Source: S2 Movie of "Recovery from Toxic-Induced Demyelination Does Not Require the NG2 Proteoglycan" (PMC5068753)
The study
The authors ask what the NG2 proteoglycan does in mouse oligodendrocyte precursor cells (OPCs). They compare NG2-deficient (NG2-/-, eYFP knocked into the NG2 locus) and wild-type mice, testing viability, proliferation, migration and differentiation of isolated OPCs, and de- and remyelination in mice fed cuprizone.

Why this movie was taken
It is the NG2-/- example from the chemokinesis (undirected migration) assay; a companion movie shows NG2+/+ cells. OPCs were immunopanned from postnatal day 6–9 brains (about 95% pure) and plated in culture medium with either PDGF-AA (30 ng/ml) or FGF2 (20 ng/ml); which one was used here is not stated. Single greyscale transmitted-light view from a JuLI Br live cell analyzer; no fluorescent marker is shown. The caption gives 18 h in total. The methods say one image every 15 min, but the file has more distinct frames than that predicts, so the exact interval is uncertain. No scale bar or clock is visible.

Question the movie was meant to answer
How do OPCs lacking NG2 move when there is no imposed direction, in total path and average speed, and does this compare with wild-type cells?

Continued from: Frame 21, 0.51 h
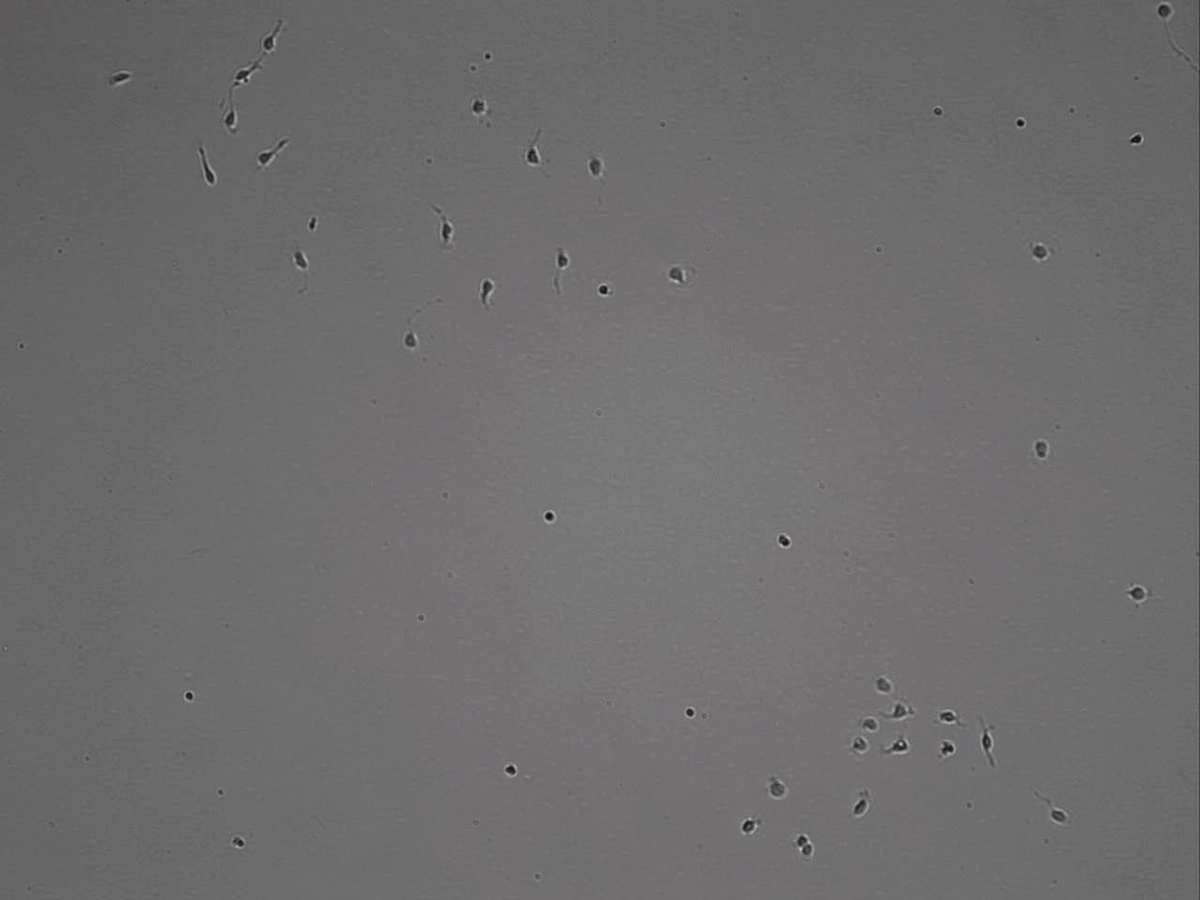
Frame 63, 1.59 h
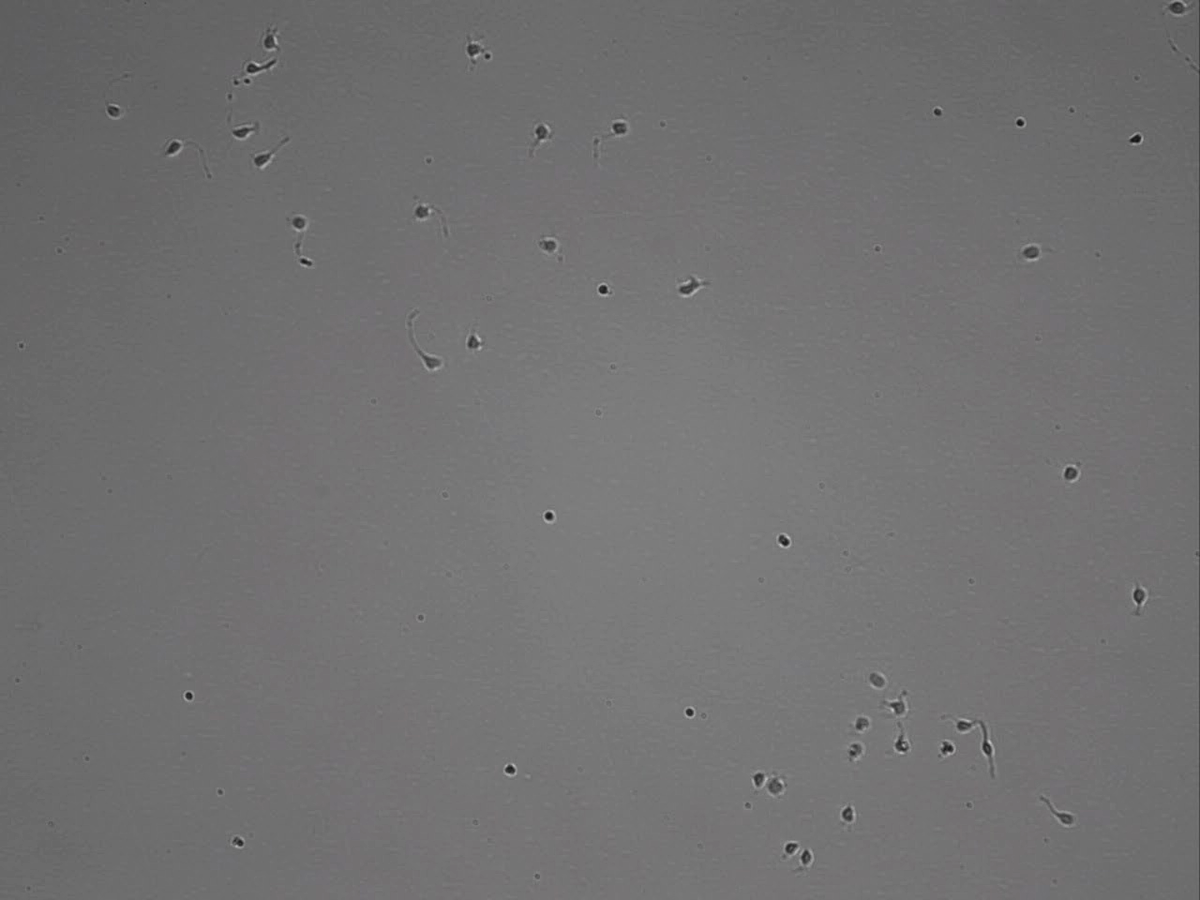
The NG2-/- OPCs now crawl several body lengths, using saltatory migration: adhesions at the rear hold while the body moves ahead, so trailing processes are left stretched along the route. In the spread-out group, the spindle-shaped cell at the outer edge slid up past its leading process, then slowed, leaving a curved tail ending near its old position. Its neighbour's tail likewise follows the bent path it took. Two others advanced steadily in opposite directions, as expected without a shared cue.

The cell with the anchored process advanced, stalled, and has just thickened that process as its body tapers into it. Cytoplasm is probably entering the old rear, which could begin a polarity reversal. A small particle beside another cell now lies on its trailing process, probably stuck to it. The chain's link has stretched into a thin, beaded strand.

The tighter group is less static than before: one cell moved in quickly beside a neighbour, another touched an adjacent cell with its process, and the touching pair separated, so their contact was not permanent.

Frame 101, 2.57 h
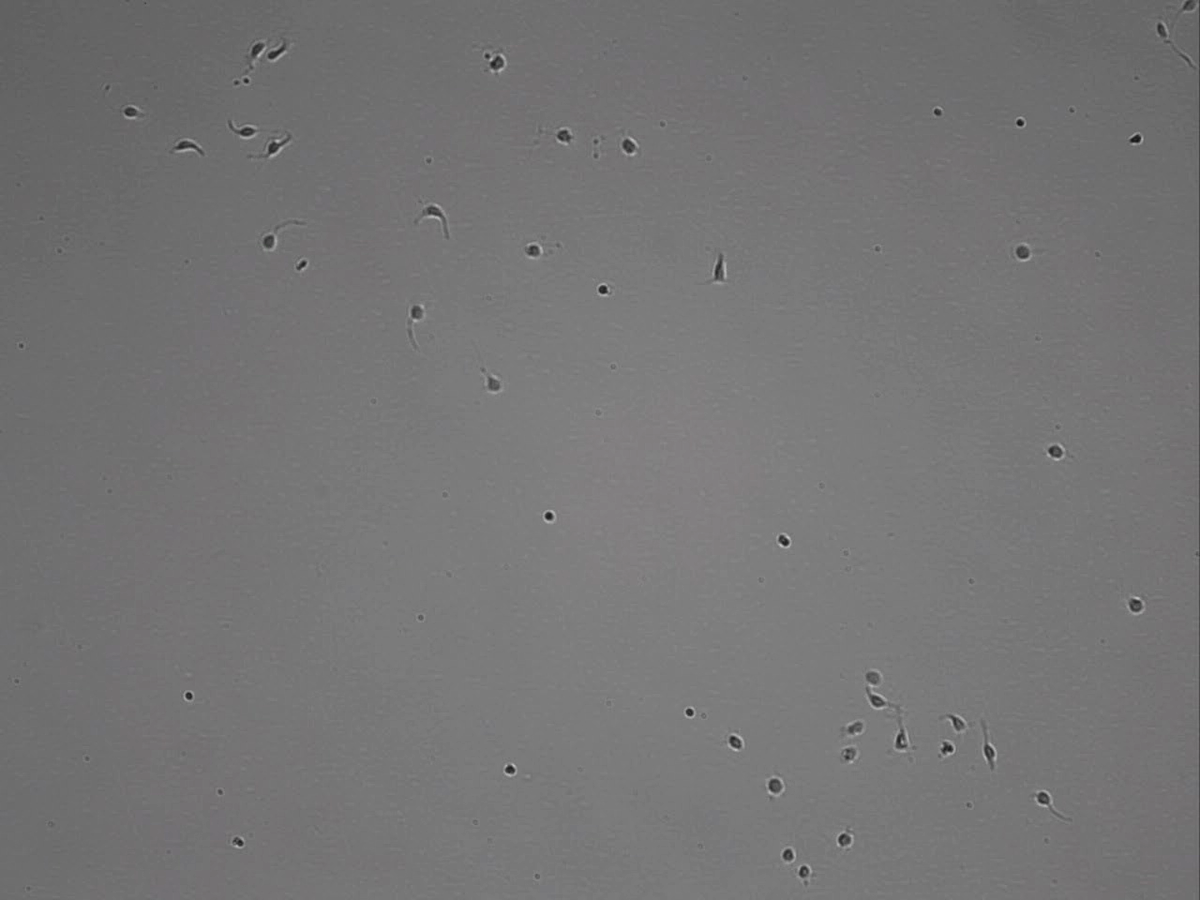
The NG2-/- OPCs now repolarise as well as travel. The cell whose old trailing process had thickened does reverse: its body shoots back along that process to near its far end, leaving a thin beaded tail where the body had been, then nearly stalls. An adhesive, microtubule-supported process can probably serve as front or rear, depending on where actin assembly and contraction act. A nearby cell may follow: it withdraws a brief new process, and its body arches into its former tail.

The cell with the particle on its tail lets it go and crawls off. Its new process lengthens while its tip stays put, so this is a fresh trailing process. Another cell leaves detached beads on the substrate, probably membrane from a torn tail. The chain's link is gone, leaving specks, so that contact was transient.

In the tighter group, the cell that had joined a neighbour leaves again, and another close pair separates. Frequent turns make total path a poor guide to net displacement.

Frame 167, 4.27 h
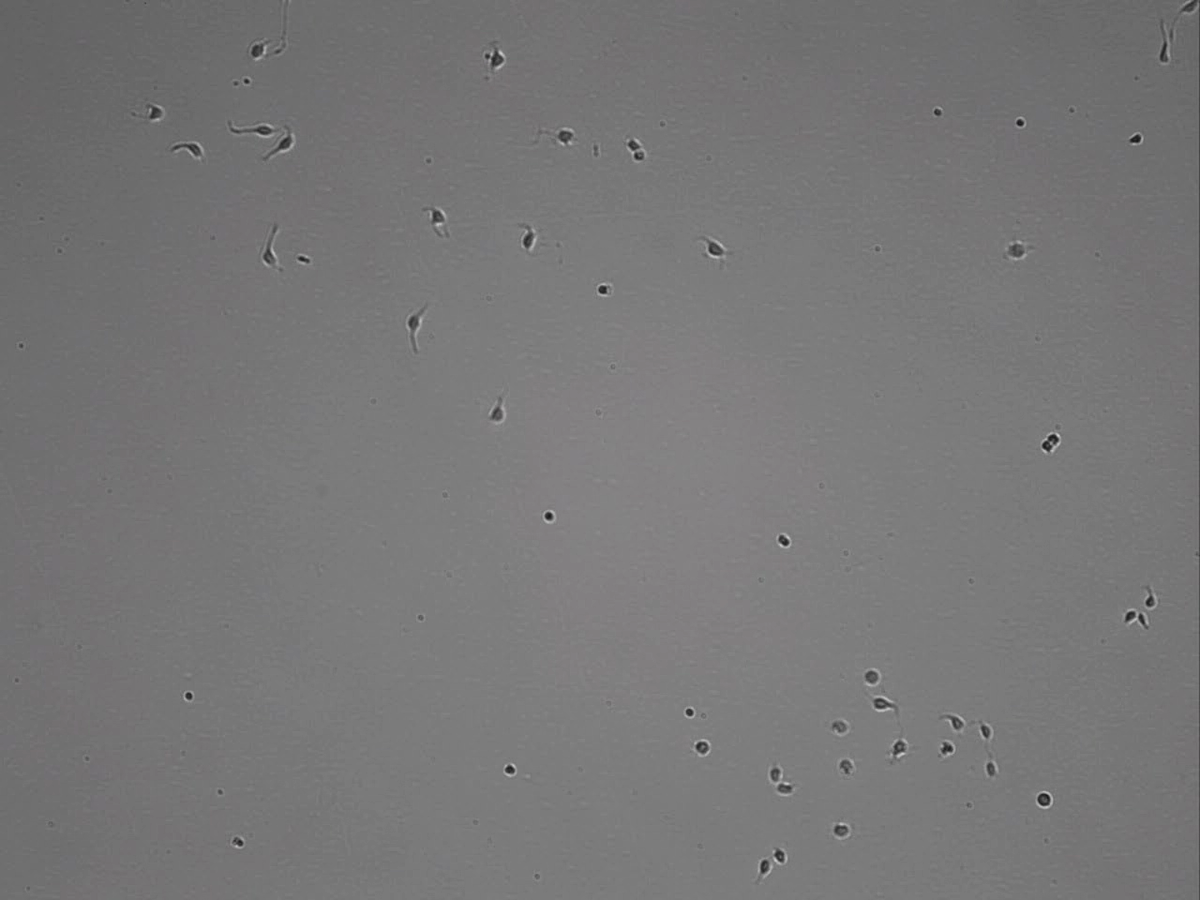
The NG2-/- OPCs now divide one after another as well as migrate, so they still proliferate without NG2, presumably under the supplied growth factor. In the tighter group, a cell becomes a dark, bright-rimmed sphere and then two, and a spindle-shaped neighbour gives way to a pair that draws apart. In the spread-out group, a cell stretched along a long tail pulls it in, rounds and divides; another isolated cell has just pinched into two lobes. Rounding probably comes from loosened adhesions and a stiffened actomyosin cortex. Each sphere lasts only two to four images, a nominal 8 to 15 minutes, which is short for a mammalian mitosis and suggests the real interval is longer. One more cell has just lost its tail and rounded.

One isolated cell divides three ways: a single sphere pinches directly into three lobes, rounds up again, then separates into three cells, and no cell joins from outside. A three-lobed furrow points to a spindle with an extra pole, though no spindle is visible. The tailed cell also re-rounded after its first furrow before splitting, so a first furrow can relax.

Other cells keep repolarising: one loses its process, rounds, sprouts several, then crawls off. The cell that reversed barely travels and grows a second process. Each division ends one track and starts two or more, which complicates path measurement.

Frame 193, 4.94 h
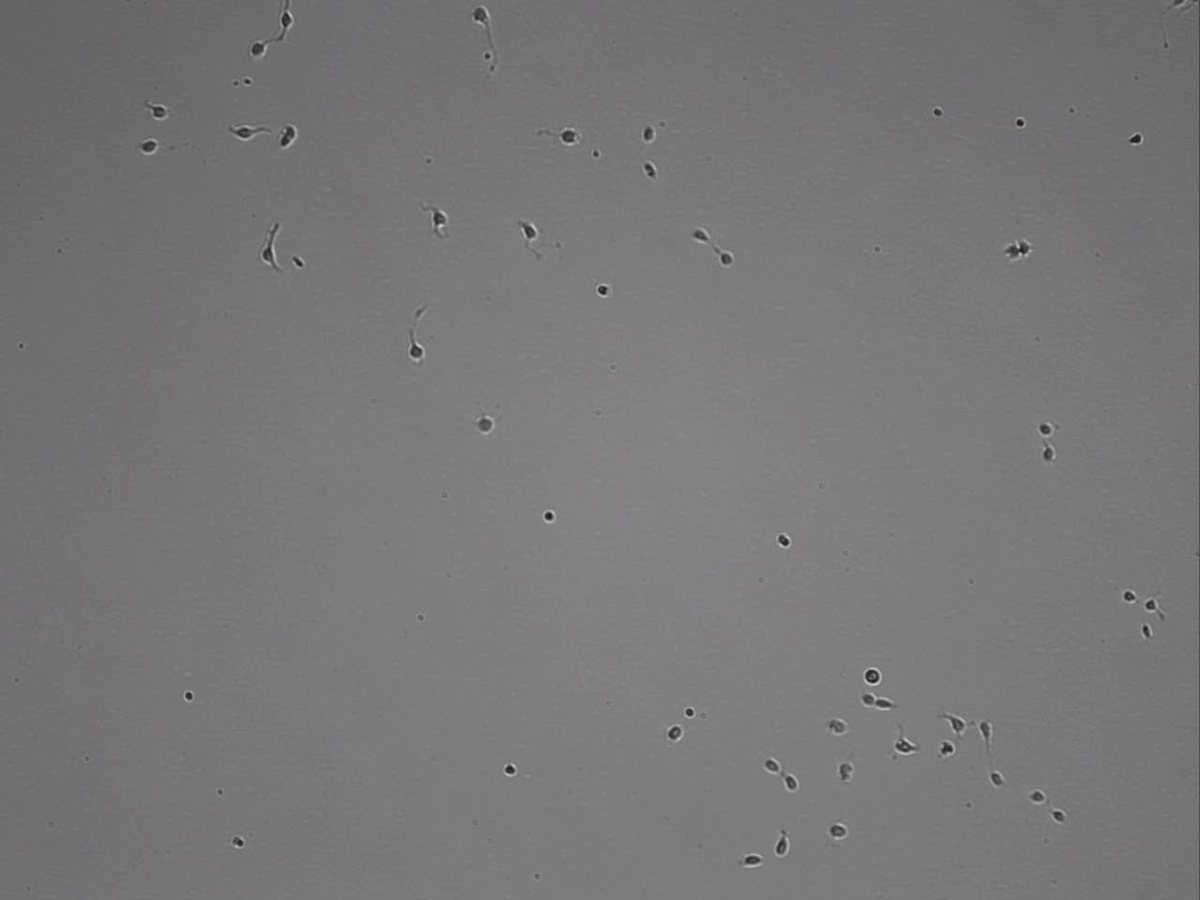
A wave of division runs through the NG2-/- OPCs, and the daughters quickly return to migration. In the spread-out group, one polarised cell retracts its processes, rounds, splits, and its daughters draw apart on a thin link, probably the residual cytokinetic bridge. A flattened, fringed cell rounds and becomes a doublet. In the tighter group, a tailed cell and an already round one also split, and another sphere has darkened as if entering mitosis. Such clustering may reflect a shared growth-factor stimulus after plating. The isolated cell that had just pinched into two lobes relaxes into a single full-sized sphere, stays round briefly, then furrows along a different axis and separates. Its first furrow therefore probably formed and regressed before cytokinesis was completed.

The three small cells from the odd division have separated and put out processes, so all look viable so far.

Between divisions, saltatory migration continues. One cell glides off a long beaded tail, another slides down its own axis, and a third nears the small dark sphere beside the tighter group, then turns away. That sphere stays immobile, so it is probably dead or quiescent.

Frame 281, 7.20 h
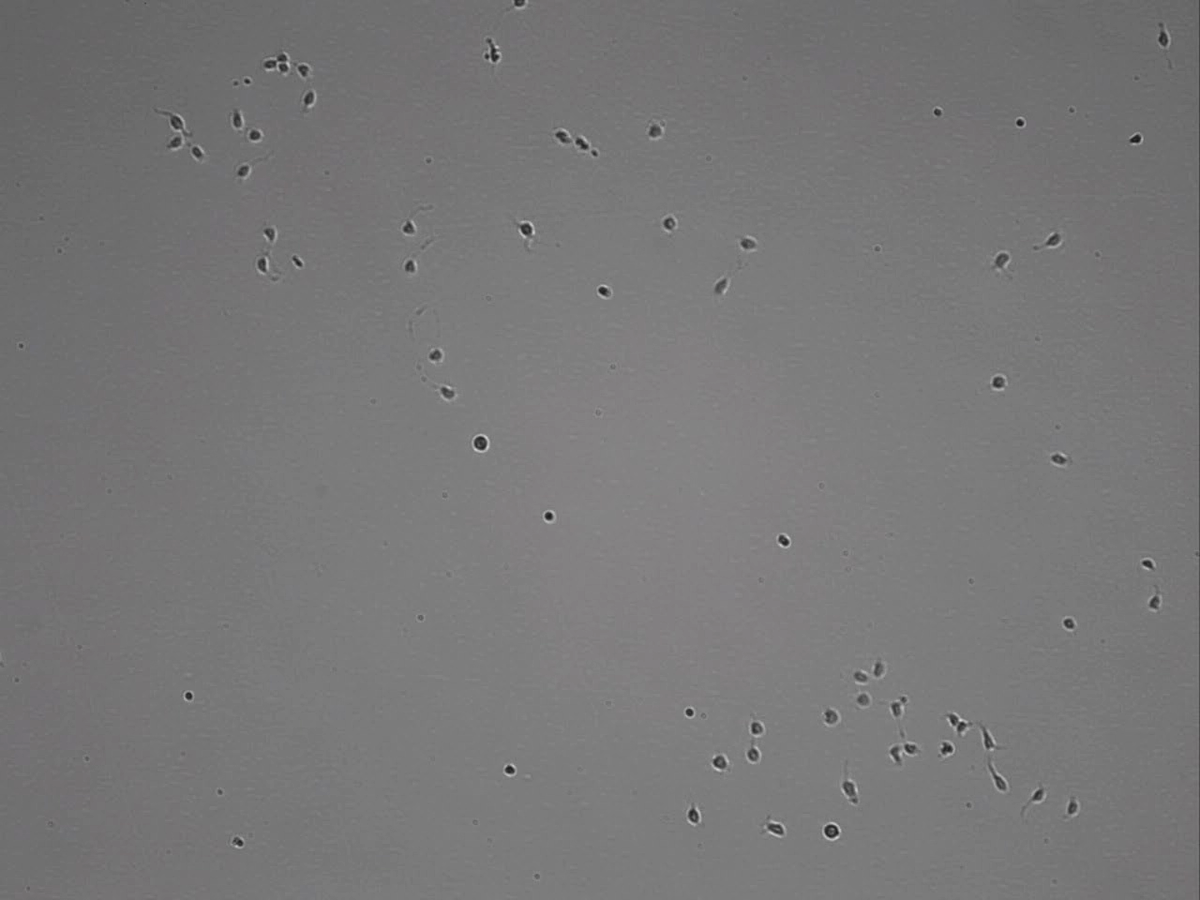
The NG2-/- OPCs keep dividing, especially in the spread-out group, and mitosis interrupts migration only briefly. At least half a dozen cells split there. An elongated cell loses its process, rounds into a bright-rimmed sphere, becomes a doublet and separates. In the tighter group, the sphere suspected of entering mitosis does divide. Two more cells, one in each group, have just rounded the same way and are probably next.

Daughters polarise within a frame or two, often leaving tails that point back toward their sister. In one pair, the sisters separate on a thin strand, then one turns to follow the other, so their tails form an arch that breaks into beads. Such strands could therefore be trailing processes as well as the cytokinetic bridge I proposed. Another pair separates widely, nearly rejoins, then parts again.

All three products of the odd division remain motile and disperse, supporting viability. The small dark spheres stay fixed, so they are probably dead or quiescent. As density rises locally, crowding may increasingly shape the paths.

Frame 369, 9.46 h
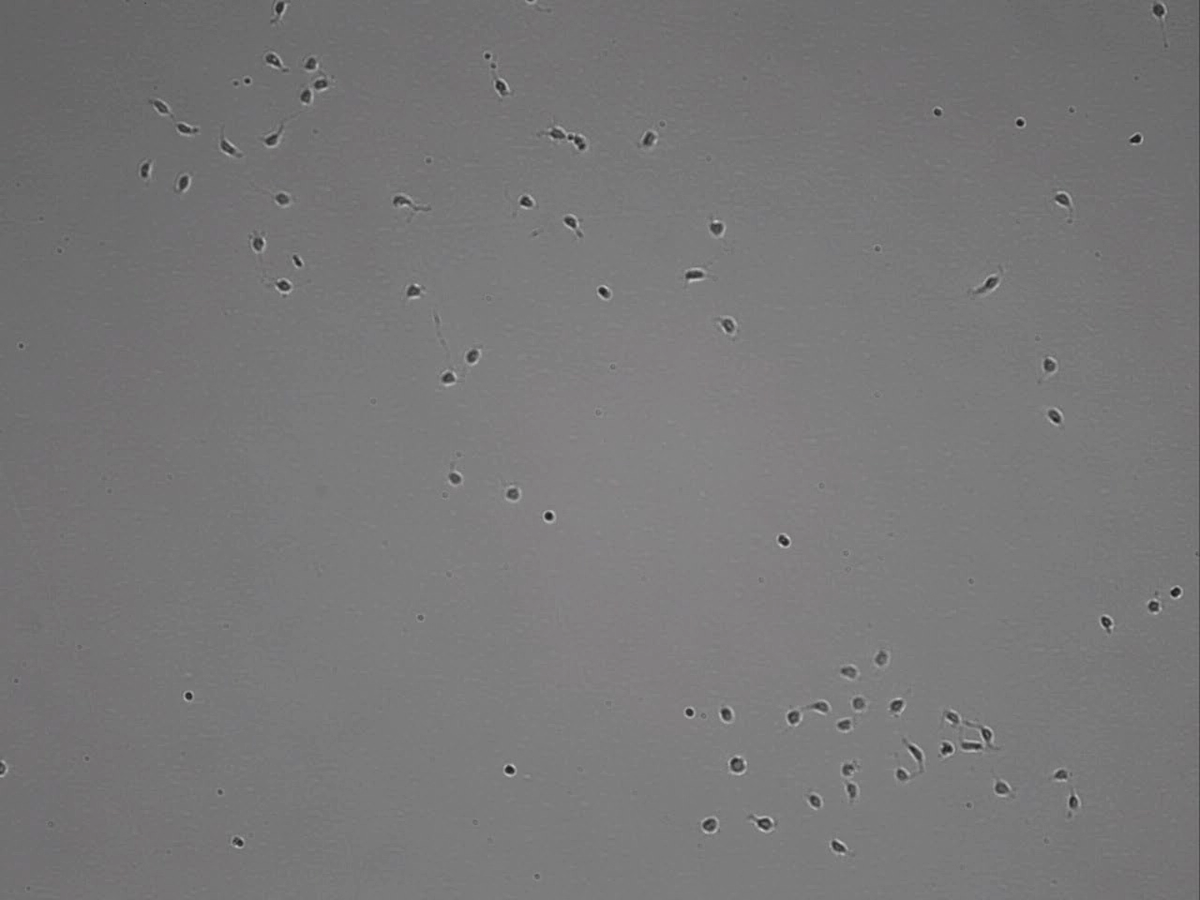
The NG2-/- OPCs shift from a burst of division back toward migration, although division has not stopped. Both cells I expected to divide do so, one in each group, and their daughters separate and send out processes. At least four more follow. In the spread-out group, a cell with several processes pulls them in, stays a sphere for two images, then splits, and another divides near the outer edge. In the tighter group, two cells with short processes round, darken and divide. That is about half as many as in the previous interval, perhaps because many cells recently divided and are now between mitoses. Two rounded, bright-rimmed cells in the tighter group do not split.

Much of the movement is back-and-forth. One of the sisters that had left the arched tail runs back along it, returns, touches its sister and parts again, leaving a thin tail. This supports the idea that an adherent trailing process can serve as a return track, probably when contraction and actin assembly switch ends. Such cells accumulate path with little net displacement, while the small dark spheres stay fixed. Of the three products of the odd division, one travels to the edge of the field, comes back and settles near a sister as a compact, process-free cell.

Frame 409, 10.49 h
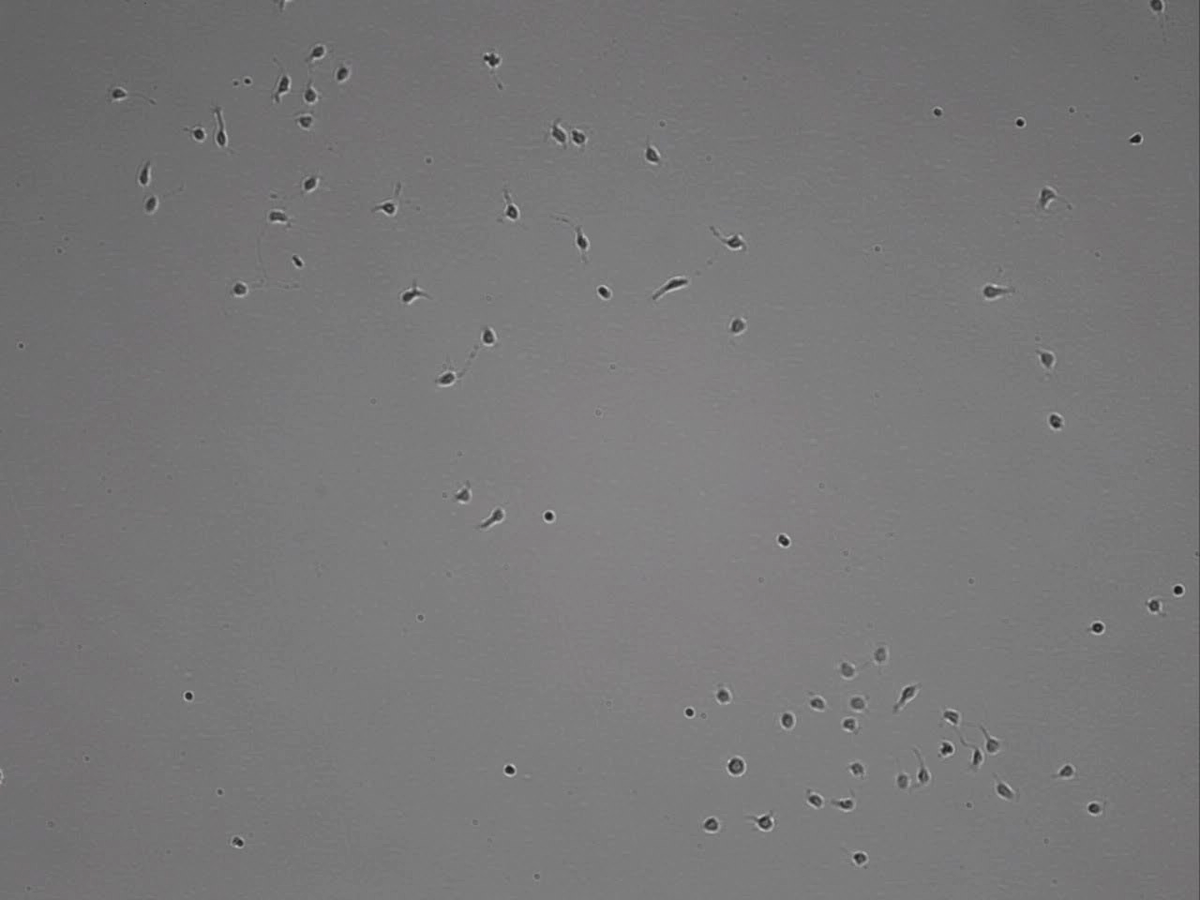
The NG2-/- OPCs are mainly migrating again: I see no clear new division, and close pairs in the tighter group are drawing apart. The bright-rimmed round cells there have not split, one having only enlarged slightly, so roundness alone does not show that a cell is in mitosis. Of the three products of the odd division, one has become a small, dark, immobile sphere. It is well below the size of a cell rounding for mitosis and is probably dying or dead, as might be expected if it inherited an unbalanced set of chromosomes.

Saltatory steps stand out in the spread-out group. One cell stretches along its axis, moves up within about two frames, then nearly stops, leaving a long curved tail; the neighbour it leaves creeps the other way and pays out its own tail. Another holds its leading process on a small dark particle for several frames before its body jumps there, consistent with adhesion at the tip preceding contraction that pulls the body forward.

The sisters with the broken arched tail separate on a thin strand, while the nearly stationary one gradually shortens its old process. It is probably recovering membrane and cytoskeleton, so old tails can be resorbed as well as shed or reused.

